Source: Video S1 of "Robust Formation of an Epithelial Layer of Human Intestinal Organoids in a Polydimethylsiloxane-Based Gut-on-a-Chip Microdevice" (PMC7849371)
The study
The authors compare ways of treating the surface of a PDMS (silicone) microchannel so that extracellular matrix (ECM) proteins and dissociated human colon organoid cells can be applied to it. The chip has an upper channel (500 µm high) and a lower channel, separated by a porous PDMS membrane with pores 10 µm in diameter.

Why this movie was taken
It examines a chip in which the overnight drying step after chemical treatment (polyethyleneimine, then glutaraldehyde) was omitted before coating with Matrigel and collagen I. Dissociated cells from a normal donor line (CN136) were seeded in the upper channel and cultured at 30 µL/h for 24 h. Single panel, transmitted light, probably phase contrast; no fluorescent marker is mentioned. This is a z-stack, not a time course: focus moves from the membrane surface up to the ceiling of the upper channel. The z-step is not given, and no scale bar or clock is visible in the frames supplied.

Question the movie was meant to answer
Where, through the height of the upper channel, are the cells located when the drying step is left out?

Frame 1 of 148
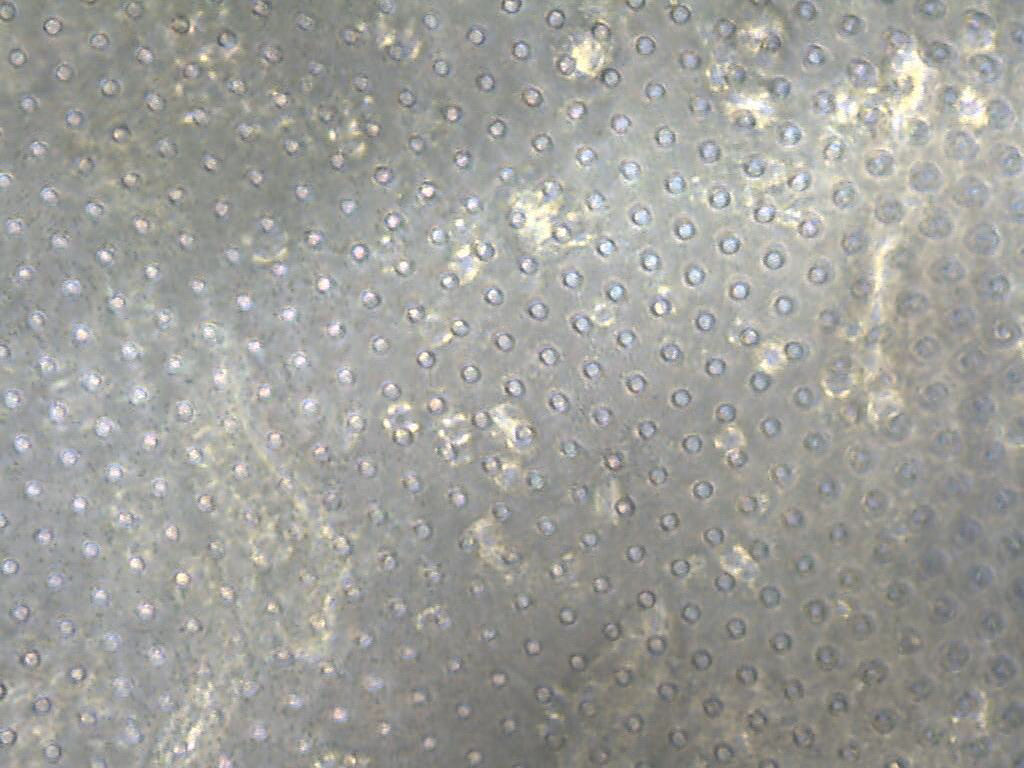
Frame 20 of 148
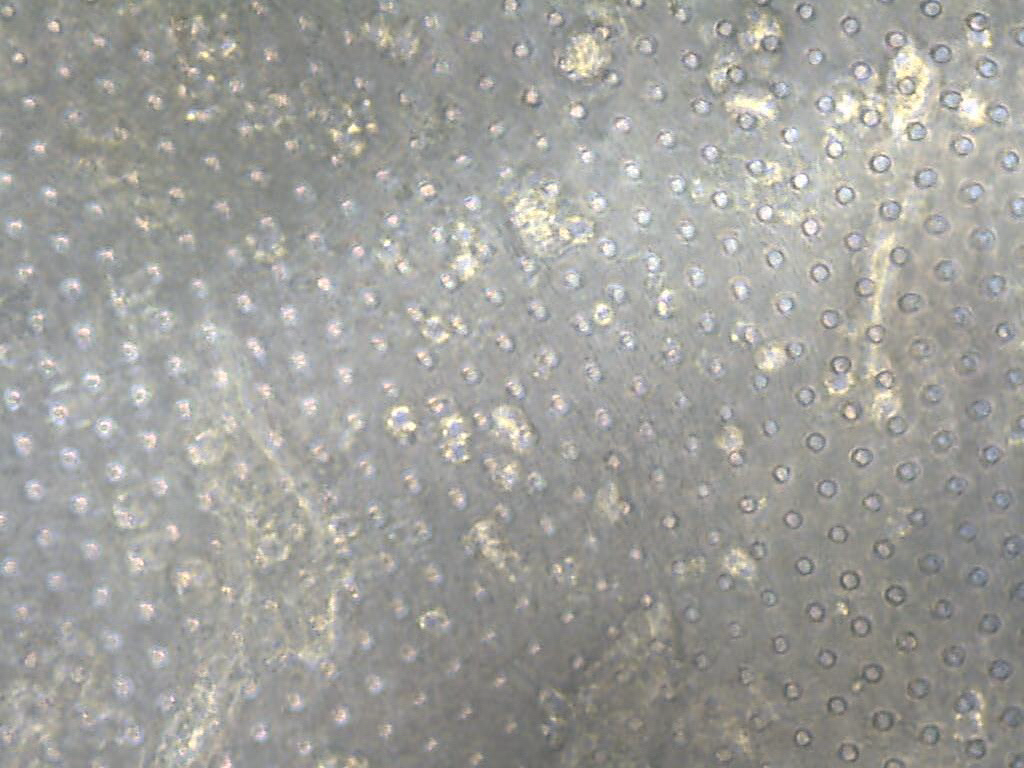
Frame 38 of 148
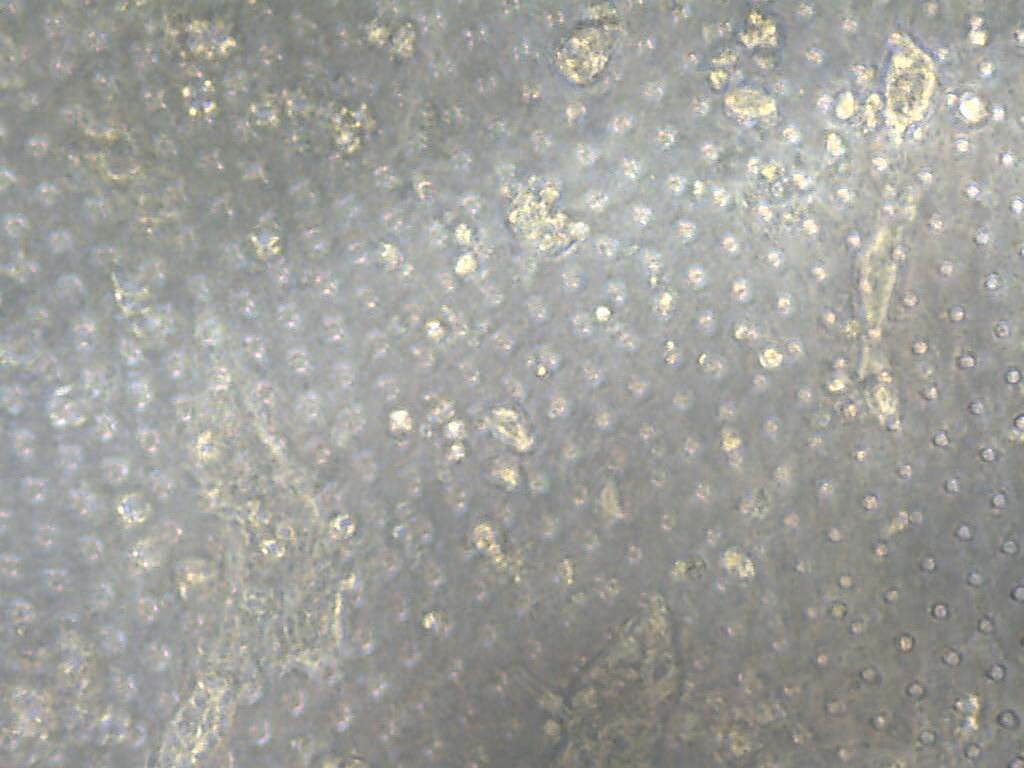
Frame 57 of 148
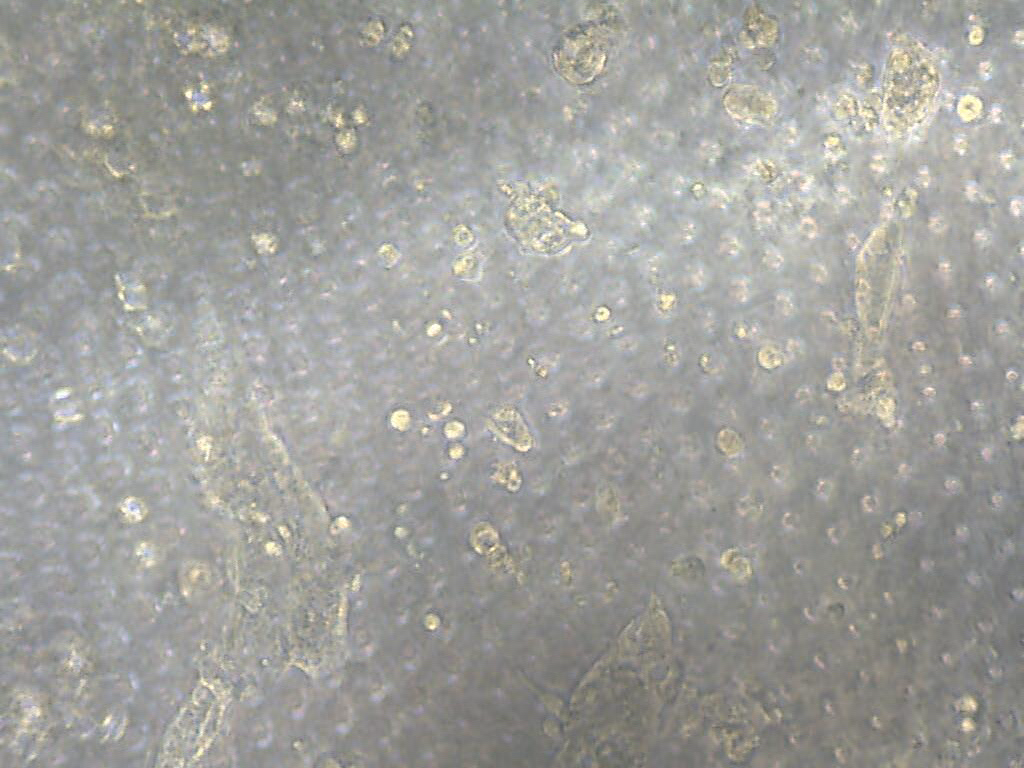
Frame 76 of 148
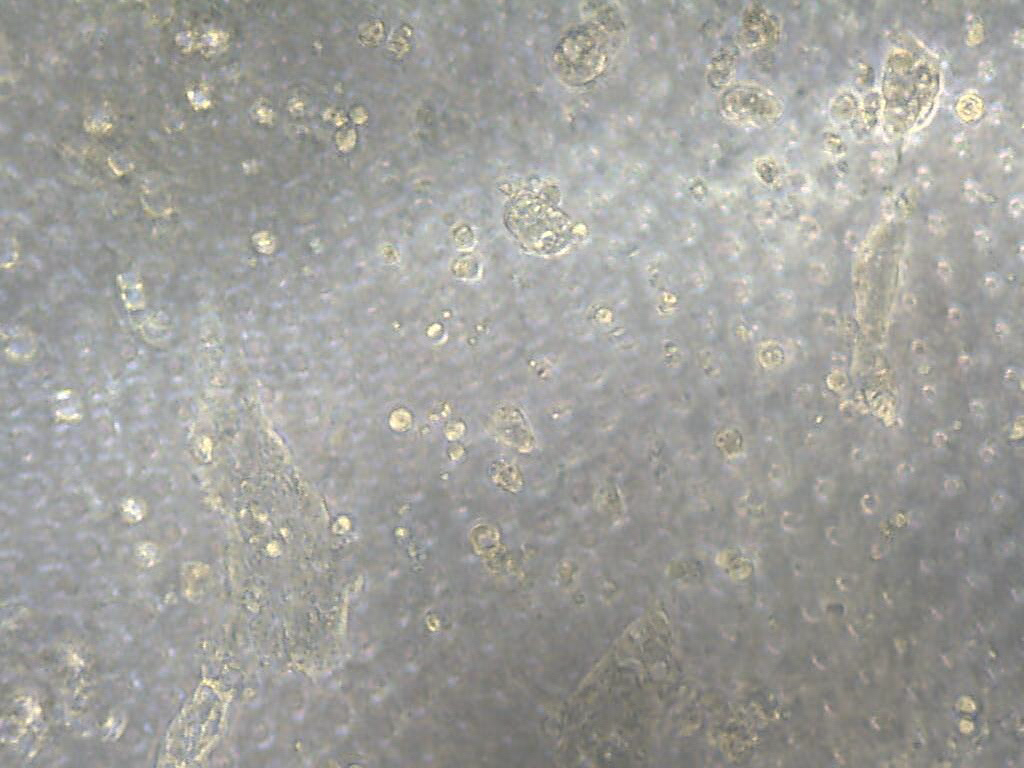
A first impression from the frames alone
The gap between membrane and cells is wedge-shaped: cells ride highest where the membrane is lowest. Seen: on the higher side, pores sharpen late (about frames 20-38). Over the lower side, pores are past best focus at or near the start, yet many round cells there become crisp only from about frame 76 to 118, after many central cells have softened. Cells resting on a tilted membrane would show the opposite order. Inference: the cells hang in a layer that does not follow the membrane, such as a matrix film anchored at the raised part and lifted elsewhere, or a gel that set level while the membrane bowed. The membrane could also have sagged away from cells already held in gel. That last case would make membrane deflection, and not only the missing drying step, a cause of the failed sheet.

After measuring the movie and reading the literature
Cells lift off one side of the membrane
In one field of one chip made without the drying step, cells focus close to the porous floor on the right and progressively higher above it towards the left, where the floor focuses lowest, probably because unlabelled matrix holds them up.

What cannot be tested comes first. The movie has no height scale, no matrix label, no dried-chip stack and no second field. The claim is about 83 cells and clumps in one field.

In a silicone gut chip made without the drying step, colon organoid cells do not form a sheet. The authors say matrix gels into a web that holds cells at different heights. The first reader proposed a wedge: the gap between membrane and cells is widest where the membrane is lowest.

The membrane's pores mark its height, because each shows the same dark-ring, bright-dot, blur sequence as focus rises. That sequence ends at about frame 20 on the left and 53-60 at the right edge. It follows horizontal position, not image radius, so field curvature is not the cause. Cells show the opposite order: at least 119 on the left, 44-54 on the right. The gap falls from 96 frames to 1 (rho -0.89; block bootstrap -0.92 to -0.80). None of 18 left cells, but 22 of 30 right cells, focus within 15 frames of local pores; 8 of 30 right cells do not. Tilting the chip shifts pores and cells together and cannot make this gap.

Some results narrow the claim. Cells climb only over the left part (rho -0.61, n=35), where the membrane is flat. Right of x=450 cells show no trend (rho -0.08, n=48) and the gap changes because the membrane rises. Also, my detector began at frame 35. Including all frames weakens the gap correlation to -0.71; early frames alone give 11 close-gap candidates on the left. On inspection 8 sit on pores and none of the 11 is a resolved round cell, though thin cells could be missed.

The wedge is therefore seen; its cause is inferred. A membrane sagging from fixed cells, or a level gel, fits the right half but not the left. Matrix that runs near the membrane on the right and rises on the left, plus a membrane slope, fits both. Sheet-like material visible through many planes and the paper's stained webs agree, but a single continuous film is not shown. What sloped the membrane is unknown.

Focus stops near frame 119 and no ceiling surface appears, so the caption's full-height scan is not evident.

The nearest paper is the source itself, which already reports the web and the varied heights. What remains is the spatial order within one field: a modest refinement of a known coating failure, and a reminder to measure membrane height before judging attachment.

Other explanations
(1) Membrane sagged away from cells held in gel. Fits the right (cells level, rho -0.08; pores rising, rho 0.93) but not the left, where cells rise (rho -0.61, n=35) over flat pores (0.05). Main cause 0.12; contributor 0.4. Pressure or deflection over time cannot be tested in a single z-stack.
(2) Gel set level over a bowed membrane: fits the right half, fails on the left where the cell layer is not level. Whole-field cause 0.07.
(3) Field curvature: pores follow x (0.87), not radius (0.18), and it would move cells the same way. <0.03.
(4) Chip or focal-plane tilt: may make part of the pore slope, so 'lowest side' is relative; shifts pores and cells together, so cannot make the gap. <0.03 for the gap.
(5) Cell size or optical differences: would need to change steadily by tens of frames across similar-looking cells; cell size was not measured. 0.06.
(6) Detection missing low left cells: tested; 11 early left candidates, none a resolved round cell by eye. That it would overturn the wedge: 0.07.
(7) Freely floating cells: no frame-to-frame wandering was evident and whole-field drift is <1 px per 15 frames, but individual cells were not tracked. 0.05.

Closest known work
Nearest: PMC7849371 (opened; source). Same: cells held at different heights by web-like matrix in a non-dried PEI/GA chip. Left as new: only the ordered left-right gap, the membrane slope, and the group of cells (22 of 30 at x>640) focusing with the pores.
PMC11795259 (opened by keyword): PEI-GA and APTMS with different coatings for intestinal organoid cells on PDMS, measured as coverage; no cell-height map in the passages returned.
PMC7408321 (opened by keyword): same group, organoid chip with a deformable porous membrane; no lifted matrix in the passages returned.
PMC8450338 (opened by keyword): gastric organoid chip with gels; only header and abstract returned.
PMC7463978, PMC6131253 (abstracts in search only; not opened): membrane-device fabrication.
All ten searches or fewer covered titles and abstracts only, so absence is weak evidence.

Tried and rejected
Whole-frame focus variance: dominated by pores. Per-cell fine-scale focus energy: contaminated by pores. Ring-minimum frame on the left: pores already past focus. Micrometre scale from blur: depends on unknown aperture, dropped. Detection over frames 1-35: weakens the trend but picks up mainly pores (8 of 11 close-gap left candidates). Field curvature rejected. My earlier statement that cells do not move was narrowed: only whole-field drift was measured.

